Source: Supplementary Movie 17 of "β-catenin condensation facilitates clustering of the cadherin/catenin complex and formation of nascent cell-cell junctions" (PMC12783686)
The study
The authors ask whether the disordered N- and C-terminal ends of β-catenin, which can drive it to form condensates, matter for how cadherin complexes are organised and for how cells build new contacts. They compare wild-type β-catenin with versions mutated in one or both ends.

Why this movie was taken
It belongs to a set following sparsely seeded MDCK (canine kidney epithelial) cells as they meet. Endogenous β-catenin is knocked out and replaced with mScarlet-tagged β-catenin cIDR*, in which aromatic amino acids in the C-terminal disordered region are mutated. Live spinning-disc confocal imaging, one panel. The only signal is mScarlet-β-catenin, in Fire false colour: dark blue/purple is low, through red and orange to yellow/white for high. 73 frames, about 3 min apart; the printed clock (h:min:s) runs from 00:00:00 to 03:36:00. The supplement says time counts from initial contact. Scale bar 10 µm.

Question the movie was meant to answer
How do cell shape, the cell edges and the β-catenin signal at the contact change over time when cells carrying this mutant meet?

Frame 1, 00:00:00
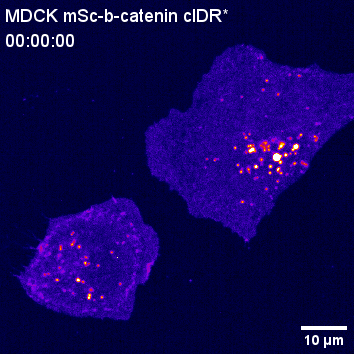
These are two MDCK epithelial cells that have not yet built a junction. Normally, E-cadherins on facing membranes bind each other, while β-catenin holds the cadherin tail and recruits α-catenin, which links the complex to actin. As protrusions meet, cadherin complexes cluster, and actin remodelling then widens and strengthens the contact. Here the only β-catenin tracked is the cIDR* mutant, which should keep its folded binding core but has lost C-terminal aromatic residues thought to help it condense. The test is whether these cells can still concentrate β-catenin at a contact and extend it.

Although the clock is said to start at contact, a gap of roughly 8 µm still separates the cells in this plane, and neither facing edge is enriched in β-catenin. Most of the mutant is spread dimly through each cell, as expected without a partner to trap cadherin. The smaller cell has a rounded lamella on the side toward its neighbour, with a brighter strip that is probably a ruffle or fold, and thin fibres at its opposite edge suggest retraction there. The bright puncta, clustered in the larger cell's interior, are probably endosomes or lysosomes carrying cadherin–catenin or residual mScarlet; this marker alone cannot exclude aggregates or condensates.

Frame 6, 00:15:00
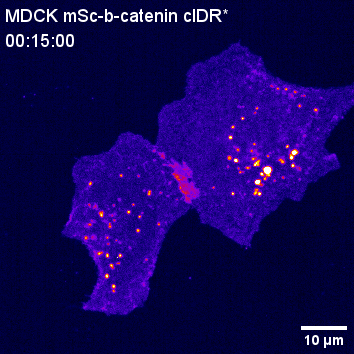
The two cells have met and begun building a junction, and the cIDR* mutant concentrates there quickly. The smaller cell pushes its lamella toward its neighbour and first touches it at 00:06:00, at two separate spots with a gap between them. Both spots are already enriched in β-catenin, and by 00:09:00 the gap has closed into one band. Cadherins binding across the gap probably trap catenin complexes, so the mutant's folded core still appears to support recruitment. The band is about 2.6–2.9 times brighter than the cytoplasm, similar to first contacts in two wild-type pairs of the same study (about 2–3 times), so initial capture looks largely spared, within the limits of three pairs.

By 00:15:00 the contact spans about 15 µm, but the strongest enrichment is a ragged patch up to 4 µm wide, not a thin line. Overlapping lamellae or a tilted interface probably explain the width; overlap alone would hardly explain the brightest spots within it. The smaller cell has also lengthened toward its partner, while its former fibre-bearing edge has drawn inward, supporting retraction there.

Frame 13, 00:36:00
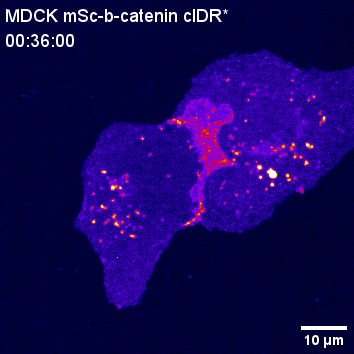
The two cells are zipping up the junction from both ends while overlapping along its upper half. The contact grows from about 15 to about 24 µm end to end, and both margins become bright with β-catenin from 00:24:00 on. New cadherin pairing and actin pulling on the contact edges probably concentrate the mutant there, so losing the C-terminal aromatics does not prevent extension.

The broad patch spreads into the larger cell's territory and reaches about 10 µm across by 00:30:00, supporting overlapping lamellae, probably the smaller cell's sliding over or under its neighbour. Two stacked layers could account for much of the fainter lobes' signal. After 00:30:00 the middle narrows, brightens and gains a concave edge ending in a point, which suggests contraction compacting adhesions, although membrane folding is possible.

The larger cell loses its angular corners and rounds out, while the smaller cell's trailing end narrows and its puncta gather away from the contact, suggesting both cells are reorganising around it.

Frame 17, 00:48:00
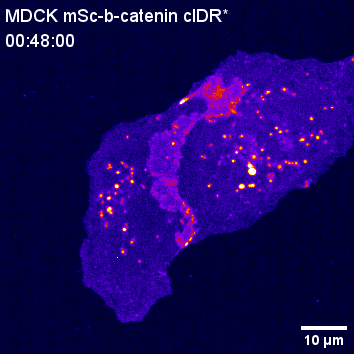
The two cells keep extending their junction, and the overlap partly reverses direction: the larger cell now probably slides over or under the smaller one along the middle of the contact. From 00:42:00 broad, ruffled lobes of β-catenin spread into the smaller cell's territory, reaching about 7 µm wide, while the overlap on the larger cell's side withdraws to the upper end. The lobes are even and dim, so doubled membrane may explain much of their signal.

The bright, pointed neck thins by 00:42:00 and is gone by 00:45:00, so the compaction suggested earlier did not mature into a stable adhesion there; the smaller cell's lamella probably peeled back under tension. The strongest line-like enrichment stays at the two margins, which move apart from about 23 to 31 µm as the notches between the cells fill in. cIDR* cells can thus extend a contact while its interior remains mobile.

The smaller cell's narrow tail spreads to roughly double its width after 00:39:00, so it is now protruding rather than simply retracting.

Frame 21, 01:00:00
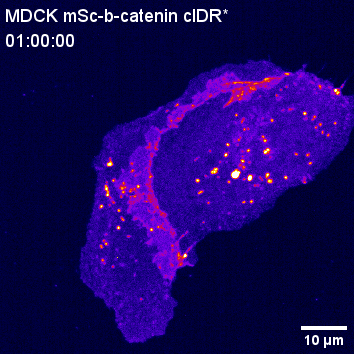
The smaller cell now appears to wrap around the larger one, and the junction lengthens quickly, from about 31 to about 51 µm end to end. The interface bulges toward the smaller cell while a thin lamella, probably the smaller cell's, runs along its neighbour's upper flank. After 00:57:00 the larger cell's far upper edge pulls back, leaving fibres still attached to the substrate, so retraction and rounding contribute to the change in shape.

Along the middle, round lobes seen at 00:51:00 narrow by 00:54:00, spread again and then become jagged, so the overlap is still remodelling. Beside it, a thin β-catenin line now traces most of the concave border, the first sign that the mobile interior is gaining a more continuous adhesion, though a folded edge could add signal. The upper patch compacts into forked strands, probably adhesions or membrane folds aligned under actomyosin tension.

At the lower notch, β-catenin-rich strands bridge the cells and a small protrusion appears, consistent with continued zipping. The cIDR* mutant therefore supports rapid extension, still without an evenly bright junction.

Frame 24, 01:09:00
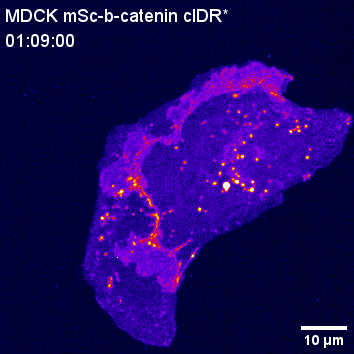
The two cells now consolidate part of the junction rather than lengthen it, with its end-to-end span staying close to 52 µm. Along the lower middle, the larger cell's probable overlap clears by 01:06:00, leaving separate lobes above and below. The border between them becomes a narrow, beaded, β-catenin-rich line about 15 µm long. Withdrawing lamellae and actomyosin contraction probably compact cadherin complexes there, and one folded membrane is a weaker explanation for such a long line. The cIDR* mutant can therefore form a locally linear junction, though an uneven one.

At the upper end, the opposite happens: the forked strands shorten and disperse by 01:09:00, so they were not lasting adhesions. A broad, ruffled overlap replaces them, probably the larger cell's lamella spreading over or under its neighbour's. Beside it, the larger cell's free edge continues to retract.

At the lower notch, the small protrusion disappears and the shared outline smooths into a concave arc with β-catenin strands along it, suggesting tension across both cells.

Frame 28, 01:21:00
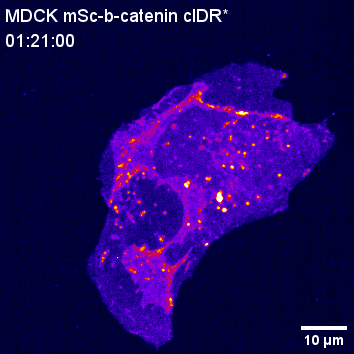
The two cells trade one linear junction for another, as the larger cell probably pulls back its upper overlap and the smaller cell pushes forward lower down. The upper overlap clears most abruptly between 01:15:00 and 01:18:00, leaving a dim single layer of the smaller cell's lamella. The new border is a narrow, β-catenin-rich line, about 20 µm long by 01:21:00. A retracting edge held by cadherins and straightened by actomyosin would sweep the mutant into such a line; a membrane fold could add signal.

The beaded line noted earlier does not last. From 01:12:00 a lobe, probably the smaller cell's, spreads past it into the larger cell's territory. By 01:18:00 a wide, dim band with a rounded inner border, bulging toward the larger cell, has replaced it. Farther up, separate overlap lobes merge along the larger cell's flank.

The span remains near 50 µm while the larger cell's far edge retracts further, so cIDR* cells are remodelling an existing contact: they can build lines, but have not yet kept one.

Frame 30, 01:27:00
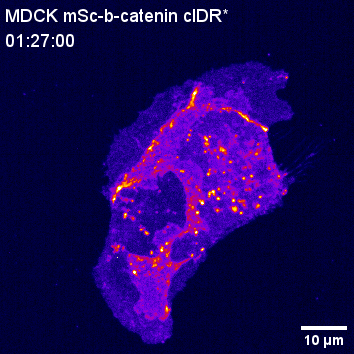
The larger cell's far corner loses its hold on the substrate, and the junction beside it survives. By 01:24:00 the corner has tapered to a point; by 01:27:00 its tip has snapped back by roughly 10–12 µm, leaving retraction fibres still attached. That speed suggests adhesion failure under actomyosin tension rather than gradual withdrawal.

The upper β-catenin line's outer end moves in about 5 µm with the cell and the line bows outward, yet it stays narrow and bright, especially toward that end. Cadherin–catenin complexes there probably remain coupled to cortical actin. The inner half is less secure: a dim, ruffled overlap, probably the larger cell's lamella, spreads past it again.

Along the other flank, the smeared lobes compact into a beaded line about 27 µm long, while a thin lamella widens outside it. The line reaches the free edge at both ends, each marked by a notch, as where two cells' edges meet. The lamella beyond it is therefore more likely the larger cell's, pushed out past its neighbour's edge, than the smaller cell's, though one marker cannot settle this. cIDR* cells can thus carry two extended linear borders at once, but ruffled overlaps persist in the middle and lower contact.

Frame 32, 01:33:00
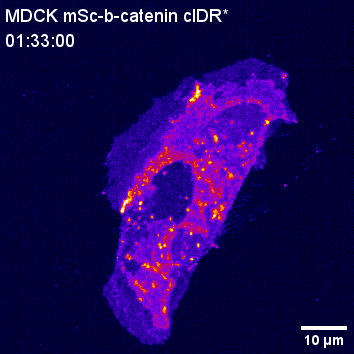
The larger cell keeps losing its free side, and this time the linear junctions do not survive. Its substrate-facing edge moves in by roughly 7 µm by 01:30:00, then the remaining lower corner gives way by 01:33:00, leaving retraction fibres and pulling the pair into a long, narrow shape. Contraction against weakened substrate adhesion probably drives this, though a small new lamella already pushes into the vacated space.

The upper β-catenin line fades from its inner half outward, leaving a diffuse arc and one bright spot at the contact margin. As it fades, a ruffled overlap, probably the larger cell's lamella, spreads beyond it almost to the shared edge. The opposite flank's beaded line also broadens into a granular band, staying bright only over its last 5 µm or so. Lost tension or sliding membranes could disperse the clusters; a tilting interface could also dim the line. The line's earlier survival was therefore brief: cIDR* enrichment persists best at the margins and in the short upper strand, which thickens.

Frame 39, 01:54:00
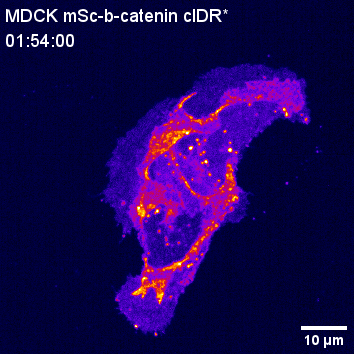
The two cells rebuild extended β-catenin lines, now deep inside the pair, as their overlaps clear and re-form. Between 01:42:00 and 01:48:00 the dim central area, initially about the size of a nucleus, lengthens to roughly 25 µm behind a sharp β-catenin-rich rim. That is too large for one nucleus, so overlapping membrane has probably withdrawn, gathering cadherin complexes at its edge; a shift in height could contribute. The rim's lower border stays bright over about 18 µm, so lines are no longer confined to the margins.

From 01:48:00 a rounded lobe pushes about 5–6 µm back into this space in six minutes, its advancing edge marked by β-catenin. This is probably a lamella, though a nucleus pressing on membrane is possible. At the upper contact, the short strand forks and is replaced by a curved line around newly cleared lamella.

Near the lower tip, enrichment compacts into prongs while the outer free edge becomes deeply concave, consistent with actomyosin tension. The cIDR* mutant thus still supports line formation, but ownership of each layer is now uncertain.

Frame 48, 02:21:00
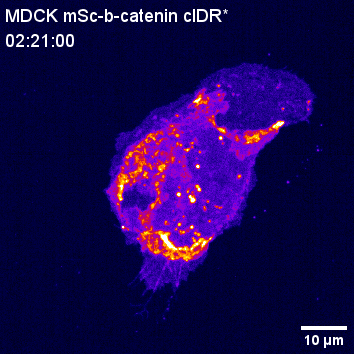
The two cells pull together into a compact mass, and β-catenin-rich borders form and break up as they do. By 02:03:00 lines outline two rounded domains, but the clear one then shrinks, from about 25 µm long to a pocket of roughly 6–7 µm, as overlap spreads over it and its rim breaks into granular clusters. The puncta-rich domain, probably the larger cell's body, instead enlarges, moves about 11 µm toward the lower tip and fills the concave free edge, which suggests a cell body with its organelles moving in rather than a thin lamella alone.

At the lower tip, the prongs merge into one thick strand by 02:06:00, then spread into a granular patch by 02:12:00. After 02:18:00 the patch moves inward about 6 µm in three minutes and becomes a bright cup, while the lamella withdraws along retraction fibres. Failing substrate adhesion under actomyosin tension probably drives this; cell rounding could also stack membrane and add signal.

At the upper contact, the overlap withdraws and leaves a line along the edge of the smaller cell's cleared lamella. It is about 15–20 µm long by 02:00:00 and, although reshaped and thickest at its margin, stays recognisable until 02:18:00 before overlap spreads from it again. cIDR* cells thus stay cohesive and can hold one border line for about 20 minutes while the others break up.

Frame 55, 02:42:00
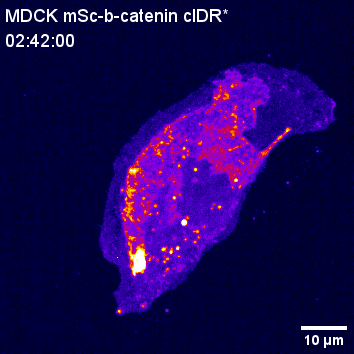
The two cells spread again, and one junction margin compacts into the most persistent enrichment of these later intervals. The lower cup shrinks from about 15 µm across to a dense clump about 7 µm wide by 02:27:00, then narrows to roughly 3.5 by 6 µm. Contraction probably packs cadherin complexes and membrane together there. Cell rounding alone is now a weaker explanation because the clump survives as the pair elongates, though folded membrane or an aggregate remains possible, and display saturation hides its true intensity.

After the old lamella withdraws, the puncta-rich cell probably pushes a new one past the clump by 02:30:00. On the far flank, the clear pocket, the last exposed part of its partner's tail, closes, and scattered clusters gather into a beaded border. A second lamella widens outside that border from 02:33:00, leaving the clump in the notch between the two. By 02:42:00 the lamellae meet without a β-catenin-rich border between them, so both more likely belong to the puncta-rich cell, closing around its partner's tail.

At the upper contact, a granular overlap advances about 9 µm, whereas the margin band thins to a short line. cIDR* cells thus sustain strong margin enrichment while the rest stays uneven.

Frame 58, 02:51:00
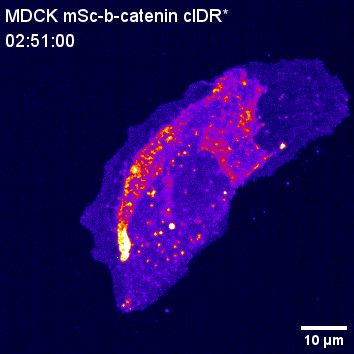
The two cells keep spreading while their two strongest margin enrichments diverge: the lower one stretches into a thicker line and the upper one comes apart. The dense lower clump lengthens from about 6 to 7–8 µm, narrows to about 2.5 µm, moves inward about 4 µm and merges smoothly with the beaded flank border. Its reshaping along the junction favours cadherin complexes under tension over a rigid, detached aggregate, though folded membrane remains possible.

At the upper contact, a lamella, probably the partner's, fills the concave notch and by 02:48:00 extends past the margin strand, leaving it inside the cell outline. By 02:51:00 the strand has shortened and shed one bright spot about 4 µm from its old tip. Probably the strand lost its anchorage and recoiled; endocytosis of the remnant is possible.

The flank lamella widens from about 4–5 to 6–7 µm. It runs into the puncta-rich cell's lower end with no β-catenin-rich border between them, whereas the overlap patch reaches the free edge between it and the upper lamella. The puncta-rich cell is thus probably spreading around its partner's trailing arm, which the dense line would mark. Meanwhile the upper overlap advances about 2–3 µm into its notch, and clusters collect along its straighter edge, so cIDR* borders are again partly aligning.

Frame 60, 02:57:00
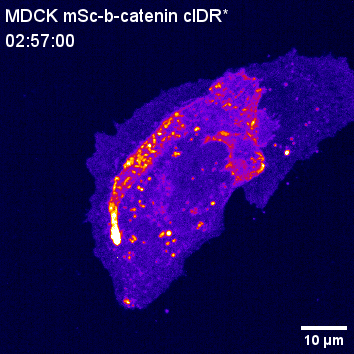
The two cells keep spreading, and tension appears to refine parts of their junction while new lamellae outrun it elsewhere. The lower strand's tip slides another 4 µm or so along the flank and its neck thins to about 1–1.5 µm. It stays joined to the beaded border, which supports a deformable adhesion being pulled into line, though packed membrane remains possible.

Along the flank, the outer lamella advances locally by about 7 µm, mostly before 02:54:00, then its edge turns jagged; the border inside it stays beaded. At the upper contact, even overlap signal dims as β-catenin gathers along the inner rim, probably because overlapping membrane withdraws. Yet a rounded, dim lobe, probably the puncta-rich cell's, pushes about 4–5 µm past the outer border.

The upper margin strand curls into a rounded rim, while its shed spot stays separate. A tongue, probably the upper cell's, extends beside the notch without zipping it shut, so cIDR* cells still protrude vigorously without securing every new edge.

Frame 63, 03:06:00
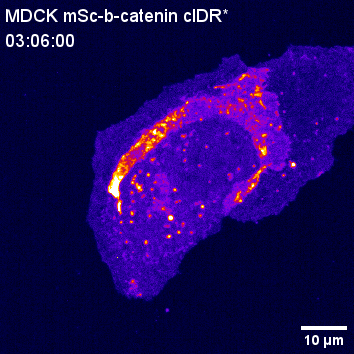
The two cells now close their upper notch and turn its curled margin rim into a line. The tongue that had not zipped spreads along its neighbour and fills most of the notch by 03:03:00. Meanwhile the β-catenin rim broadens into a curved band at 03:00:00, then straightens into an uneven strand about 10 µm long. New cadherin pairing, followed by actomyosin tension, would explain this order.

Beside it, the inner overlap rim collapses about 5–6 µm outward, briefly gathering into a bright cluster at 03:03:00 that partly disperses by 03:06:00. Withdrawing membrane probably sweeps complexes together, yet the dim lobe beyond keeps advancing, so this part stays mobile.

On the flank, the dense strand's tip moves about 6 µm inward, leaving a thin tail while its thick part bunches against the border. The adjoining beads become a denser band, suggesting that the strand is being pulled into the junction. The outer lamella smooths and still joins the puncta-rich cell beyond the strand's end without a border, which again suggests that this cell has spread around a retracting arm of its partner. cIDR* cells thus strengthen both sides, unevenly.

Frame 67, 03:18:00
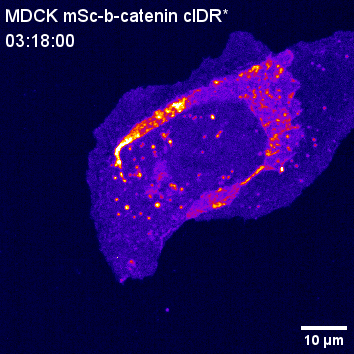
The two cells now extend their junction at the notch while tension straightens the flank border. At the notch, the contact grows from about 14 to 20 µm as the partner's lamella spreads along the puncta-rich cell. The straight strand's inner part sharpens into a thin line by 03:18:00, but its outer part broadens into overlap with internal clusters, so zipping probably outpaces compaction.

On the flank, the band narrows from about 4–5 to 3 µm and its dense end moves inward roughly 7–8 µm, hooking over as its tail breaks into beads after 03:12:00. This favours contractile pull on adhesions whose outermost anchors are failing, probably as the partner draws in a trailing arm.

Around the far side, the bright rims disperse into scattered clusters while the overlap, probably the puncta-rich cell's lamella, advances 3–5 µm with a serrated front. Its opposite tail narrows and retracts, suggesting that this cell is moving toward its partner. cIDR* cells thus keep lengthening contact, with compaction only in places.

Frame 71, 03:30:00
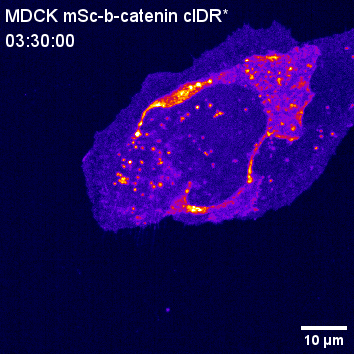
The puncta-rich cell's tail loses its hold on the substrate, and the junction lengthens and reorganises as the cell pulls in toward its partner. The tail first tapers to a point by 03:27:00, then snaps in by about 8 µm in three minutes, leaving retraction fibres. This suggests tension built until the last adhesions failed.

At the notch, the line-like contact lengthens from about 20 to nearly 30 µm. Its outer end shifts only about 3 µm; most of the gain comes at the inner end, where overlap clears and leaves a line by 03:27:00, and from bending, so this is mainly overlap converted into border rather than new zipping. By 03:30:00 the line bends into two arcs with a bright margin clump, while a dim overlap, probably the puncta-rich cell's lamella, spreads outside. Released tension probably lets the line buckle, and stacked membrane may brighten the clump.

On the flank, the dense end slides inward another 7 µm or so, drawing out a thin neck behind a compact spindle. Around the far side, overlap advances by 3–6 µm, with β-catenin still in scattered clusters, so cIDR* compaction remains local.

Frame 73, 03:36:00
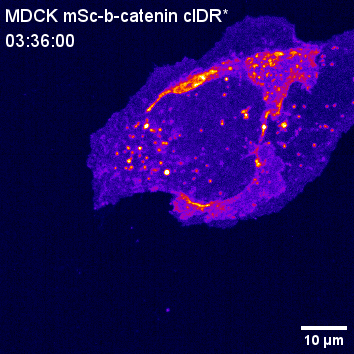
The puncta-rich cell loses another stretch of substrate hold beside the notch, while the junction remodels to the end without settling into one continuous line. Its free edge pulls in by about 5–6 µm by 03:33:00 and about 7 µm by 03:36:00, leaving a concave arc and a few fibres, again consistent with adhesion failure under tension.

At the notch, the margin clump's inner arm disappears and the clump thins to a line, probably as tension flattens stacked membrane. The inner arc fragments into beads while a lobe of overlap spreads 4–5 µm past it. On the far side, part of the overlap that had been advancing now withdraws, leaving denser β-catenin clusters behind.

On the flank, the tail breaks from its bright end spot, and the spindle slides inward about 3–4 µm, supporting failure of the outermost anchor. A large bright punctum near the lost arm resembles one already drifting inside this cell before the arm was lost, so it need not be internalised junction.

cIDR* cells thus extend and hold a contact, compacting β-catenin locally and unevenly. Two wild-type pairs in the same study drew a narrow line across their contact within about 20 minutes of touching, although they too developed overlaps, so the mutation may hinder straightening rather than contact itself.

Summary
Cadherins on facing membranes pair, and β-catenin couples them through α-catenin to actin; protrusion then widens the contact while actomyosin tension reshapes it. These two cells start about 7–8 µm apart with the cIDR* mutant mostly dim and diffuse. They touch at 00:06:00, with β-catenin enriched at once at two spots that join by 00:09:00. The contact spans about 15 µm at 00:15:00 and about 51 µm at 01:00:00, as the cells probably slide over and wrap one another. β-catenin lines form at 01:06:00–01:24:00, but disperse as overlaps shift and the larger cell's free side detaches (01:24:00–01:33:00). The pair builds internal lines by 01:54:00, then compacts, its visible footprint falling from about 1,900 µm² (00:57:00) to 1,170 µm² (02:21:00). As it respreads, a dense margin clump persists and is drawn into the flank border from 02:51:00. The line at the opposite contact lengthens to nearly 30 µm by 03:30:00, while substrate detachments continue. The cells remain joined at 03:36:00.

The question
The movie answers the descriptive question clearly, but the effect of the mutation only partly. The cells change from separate, spread shapes (00:00:00) to an elongated, wrapped pair (01:00:00), a compact mass (02:21:00) and a respread pair (02:57:00, 03:36:00). Their free edges alternate between lamellae and abrupt retraction. β-catenin enriches on contact, but stays divided among broad overlaps, clusters, bright margins and lines that last up to about 20–30 minutes before overlaps break them. No continuous, evenly bright junction forms by 03:36:00. The authors describe this movie as a failure to establish a linear contact with protrusions kept dynamic; the frames agree, provided that local, temporary lines are allowed for. Thus the C-terminal aromatics are not required for recruitment or extension in this pair. In two wild-type pairs from the same study, first contacts were enriched to a similar degree, but a narrow line crossed the contact within about 20 minutes of touch, against about an hour before the first extended interior line here. Overlap lobes also appear in wild type, and two other cIDR* movies form some lines by about 02:12–02:24, so the difference looks like slower or less stable straightening, not a strict loss. Counts over many pairs and height information would be needed to attribute it to the mutation.

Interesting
First, the cells seem to exchange sides. The initially larger, puncta-rich cell ends where the smaller one began, and between 02:57:00 and 03:36:00 the flank strand's end moves roughly 30 µm toward the partner. The outer flank lamella joins the puncta-rich cell without a β-catenin border, so the strand may mark a partner's arm being pulled out of an overlap. Confidence is good for the movement, moderate for ownership; nuclear labels and mosaic colours would test it.

Second, the dense margin clump stretches and necks yet stays attached to the border (02:27:00–03:36:00). It could be cadherin complexes packed under tension, folded membrane or, less probably, a condensate-like assembly. Confidence in the mechanism is low; test with a membrane marker, tagged E-cadherin and actin, z-stacks, FRAP and laser cutting.

Third, junction lines change around substrate detachments: one survives the 01:27:00 snap but fades by 01:33:00, and another bends at 03:30:00. Matrix adhesion may help keep junctions taut. Confidence is moderate for timing, low for cause; traction microscopy with local detachment or myosin inhibition would test it.

